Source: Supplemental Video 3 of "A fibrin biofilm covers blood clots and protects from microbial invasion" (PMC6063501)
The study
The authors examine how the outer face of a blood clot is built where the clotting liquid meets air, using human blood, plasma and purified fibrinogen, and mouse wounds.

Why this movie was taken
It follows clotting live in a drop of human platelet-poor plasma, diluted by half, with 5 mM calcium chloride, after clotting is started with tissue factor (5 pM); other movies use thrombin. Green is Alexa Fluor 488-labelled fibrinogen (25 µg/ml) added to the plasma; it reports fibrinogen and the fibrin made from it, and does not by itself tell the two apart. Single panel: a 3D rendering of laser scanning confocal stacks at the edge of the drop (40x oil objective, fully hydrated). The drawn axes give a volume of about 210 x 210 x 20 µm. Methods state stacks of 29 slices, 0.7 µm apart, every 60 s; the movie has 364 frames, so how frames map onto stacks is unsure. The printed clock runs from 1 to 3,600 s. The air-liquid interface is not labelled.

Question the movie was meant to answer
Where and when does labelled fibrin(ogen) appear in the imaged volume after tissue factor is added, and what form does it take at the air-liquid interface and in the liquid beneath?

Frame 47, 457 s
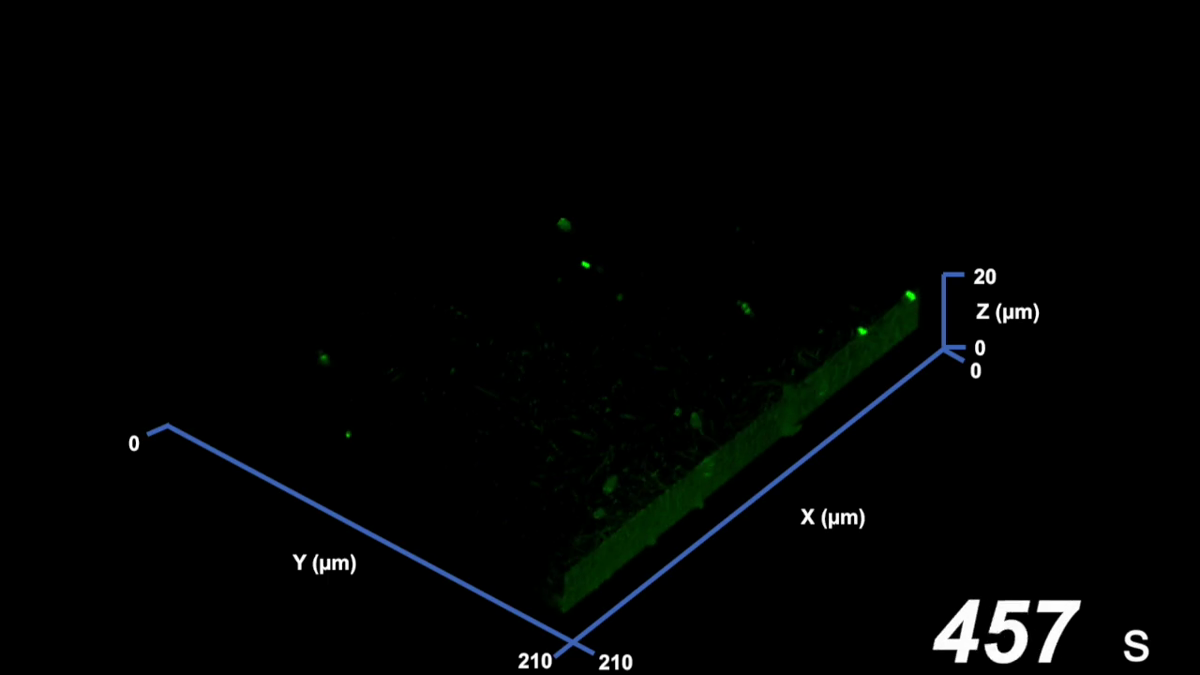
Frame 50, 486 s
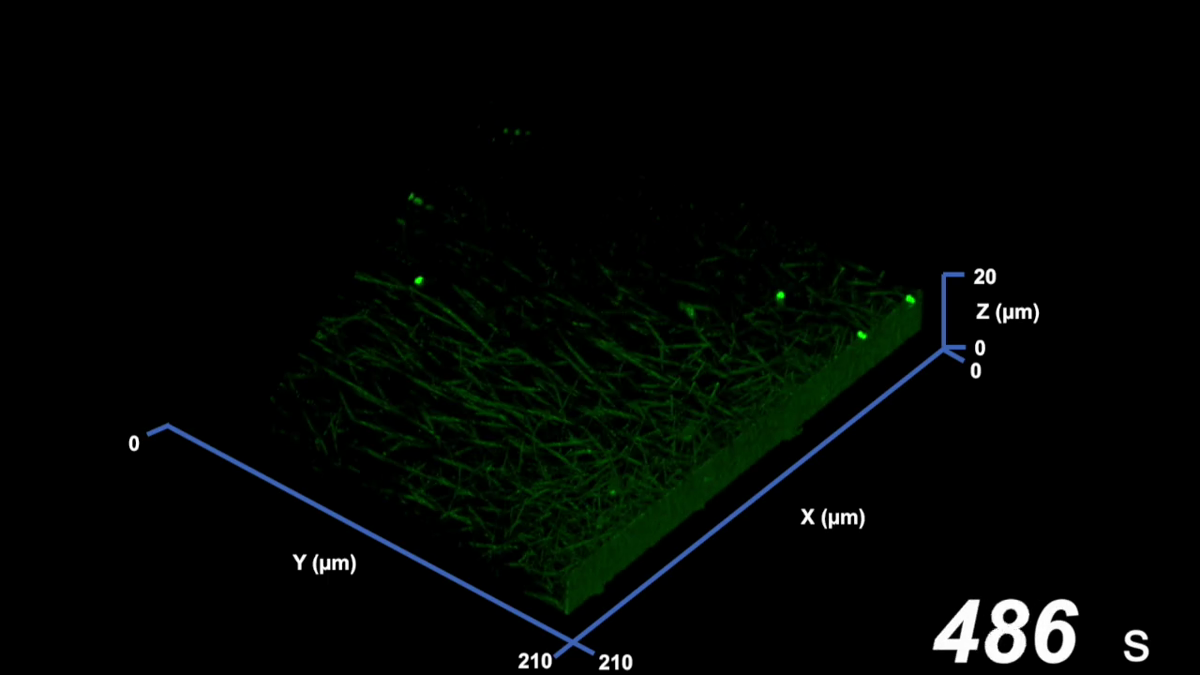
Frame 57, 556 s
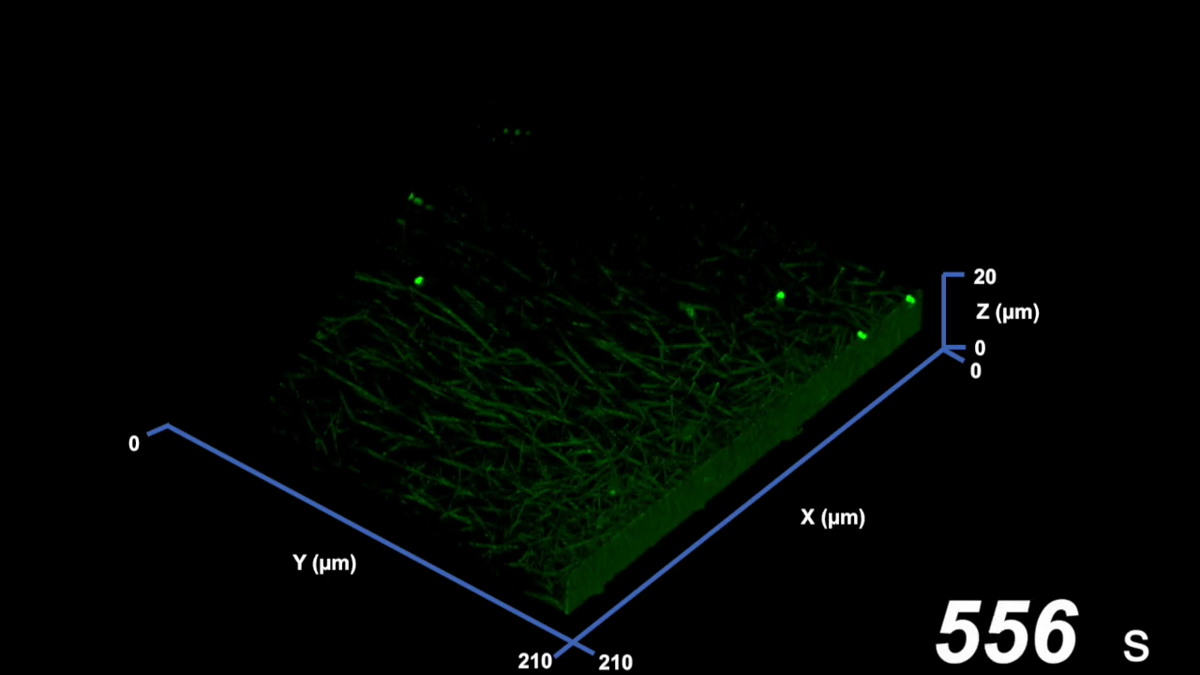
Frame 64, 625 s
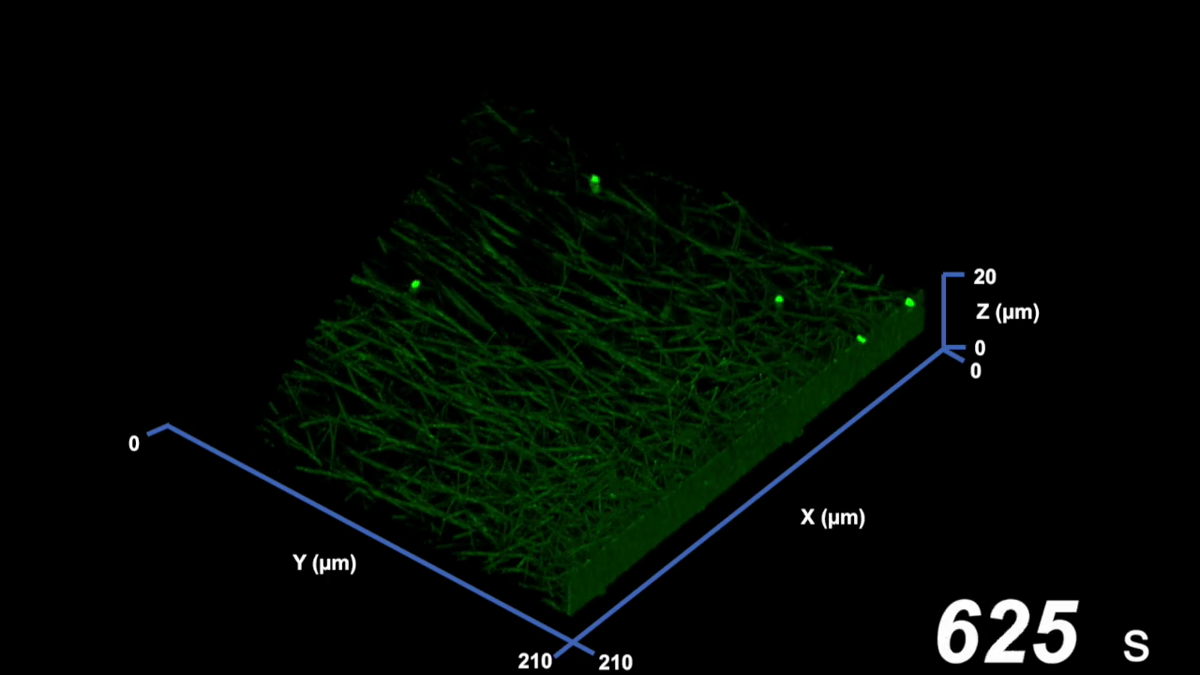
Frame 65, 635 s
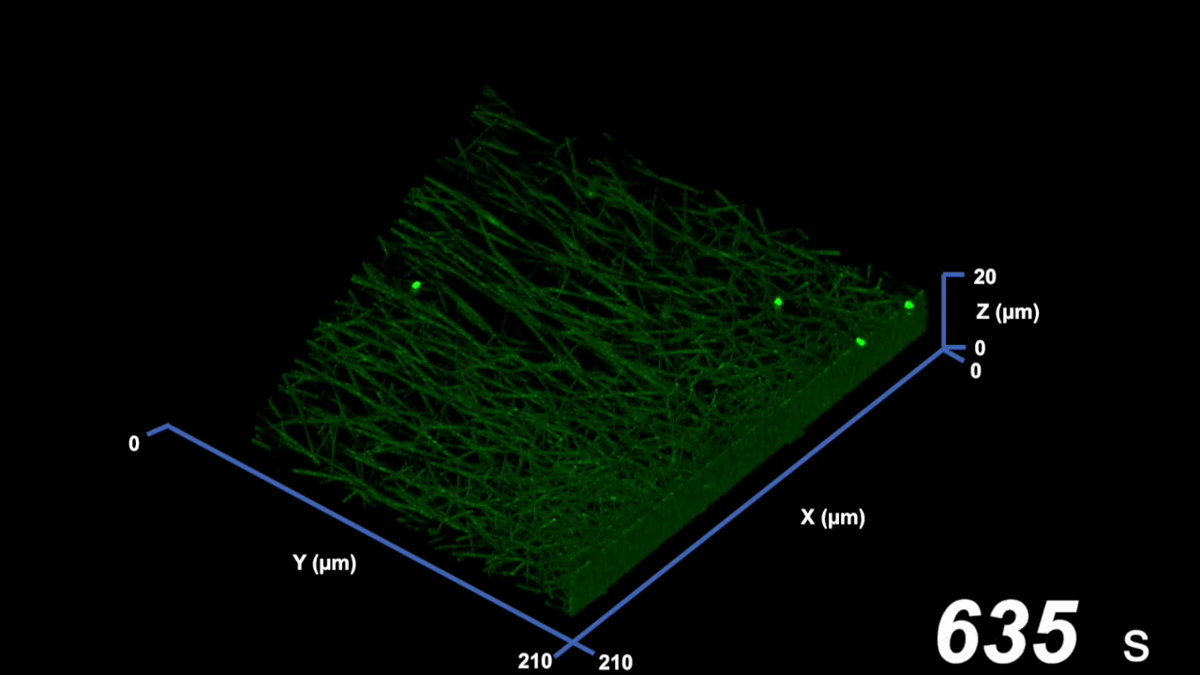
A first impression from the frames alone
Bulk fibres appear first and densest beside the sheet and reach the inner liquid later. Seen: at 417 to 457 s short fibres lie mostly near the sheet; at 486 s the mesh is dense there and sparse farthest in; by 566 s long fibres fill the inner liquid. Tissue factor was presumably mixed through the drop, so a spatial order needs explaining. Inference: the film could seed polymerisation or hold active thrombin, since fibrin binds thrombin; evaporation could concentrate protein at the edge; or residual vesicles collected there could support thrombin generation. The front also implies that the inner liquid remained below the polymerisation threshold for roughly one or two scans longer.

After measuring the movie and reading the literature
Clot fibres appear first near the drop's edge
In one clotting drop of plasma, fibres under the surface thickened first near the air-facing edge and about one and a half minutes later in the liquid 150-200 micrometres inward; the cause is untested, and an unevenly mixed trigger or drying at the edge explains it as well as the surface film does.

What cannot be tested comes first: no supplied movie has a premixed trigger, a sealed chamber, a covered drop in time-lapse or a thrombin reporter, so the cause of the order is open.

The order itself is seen in one drop. The movie gives a new scan about every 75 s on its clock, so the event spans scans at 417, 486 and 566 s. With each depth divided by its own mature signal, the liquid beside the sheet is at 45% at 486 s when the far side is at 12%; near exceeds far in 8 of 8 columns, and half-times rise through 8 of 8 depth bins, from 504 to 606 s. Mature fibres are equally bright at all depths, so dim imaging inward is not a sufficient cause. A row of dots in the empty far corner at 486 s looks like one particle still drifting there. Three limits: the 417 s scan alone is weak; half-times also differ by 90 s along the sheet; and some of the density gradient persists in the mature mesh.

One of two testable movies repeats the lag clearly: plasma with thrombin, 2,013 to 2,806 s. Purified fibrinogen is denser beside its sheet, but most of that is a lasting density difference; once self-normalised, no ordered lag remains. That speaks against a general film effect, and also somewhat against poor mixing, since that drop was started the same way.

The reader presumed mixing. Methods describe 2 ul trigger added to a drop already in the well and imaged at once, with no mixing stated. Uneven trigger is the plainest candidate. Edge drying is second: plasma without thrombin develops graded soluble label and streaks show flow, but that gradient becomes visible later than this front, and in Video 1 the early haze falls instead of building. Film seeding or film-held thrombin is possible and has no positive test here.

Supplemental Figure 4E already prints the inward order in stills, without comment in the passages read; the paper compares film with fibres and plots sheet fluorescence. Oil and petroleum jelly controls are endpoints. Fronts spreading from a localised trigger are known (PMC5501595); what is added is a measured lag in one open drop. The apparent 100 um/min is not a wave speed.

Verdict: real order, cause untested, probably from how the drop was started and dries. Its use is as a caution when film and bulk timing are compared in such drops.

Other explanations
1. Film seeds fibres or holds thrombin, about 12%. For: sheet precedes fibres; Video 2 is denser near its sheet; tethering fibres in the paper. Against: tilt along a sheet that spans X; unattached short pieces tens of um inward at 417-486 s; in Video 2 self-normalised medians at 2,251 s are about .28 .22 .23 .23 .23 .17 .27 .23, no ordered lag. No thrombin reporter.
2. Procoagulant vesicles at the edge, about 4%. For: bright particles gather there early, identity unknown. Against: Video 1 shows the lag with added thrombin, so they are not required there.
3. Self-sustaining thrombin wave alone, about 4%. Apparent 100 um/min comes from a graded lag over 1.4 scans; it is not a measured wave speed.
4. Detection depth, illumination, threshold or projection as the whole cause, about 10%. For: mature mean .75 far/near; Video 1 still graded at 3,600 s. Against: self-normalisation, flat mature fibre brightness, moving particle in the far corner; inverted microscope, so optical depth does not run along Y.
5. Scan order: unlikely; each slice covers all Y within a few seconds (inference) and the delay exceeds one scan.

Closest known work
Nearest opened: PMC5501595 (passages). Same: fibrin ordered in space in plasma from a localised trigger. Differs: immobilised tissue factor on a surface, no air interface, true front tracked over minutes. Left as new: only the measured edge-first lag (102 s over about 165 um, one drop) in an open drop.
PMC6063501 (source, opened): same data; visible in stills, not measured or described in passages read.
PMC10503960 (opened, passages): clot-surface films on hydroxyapatite; no inward order found.
Not opened, abstracts only: PMC12283144 (clotting starts on activated platelets), PMC4835725 and PMC5428518 (drop evaporation, particles), PMC10824866 (fibrin under flow). Searches; no hit described edge-first bulk fibrin in an open drop.

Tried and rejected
Frames as independent time points: rejected. Brightness falloff as sole cause: rejected. Film-parallel front: not supported (X tilt). Video 2 as a clean repeat, and as support for seeding: withdrawn; half-times by mean are 2,321, 2,806, 2,668, 2,806, 2,876, 2,668, 2,876, 2,668 s, the nearest bin contains film, coverage alone is ordered over the first four or five bins (2,043, 2,321, 2,598, 2,806, 2,876 s), 95th-percentile half-times are disordered by particles. Fibre alignment along Y as proof of growth from the sheet: main and Video 1 mostly 77-98 degrees, anisotropy mostly .5-.9 but weaker near the main sheet, null .04-.22 main and .18-.37 Video 1; but flow along Y would do the same, and Video 2 gave .85-.9 near 40 degrees, probably projection bias. Video 8 nearest bin lay at or outside the drop edge and was not used; its second bin filled late.

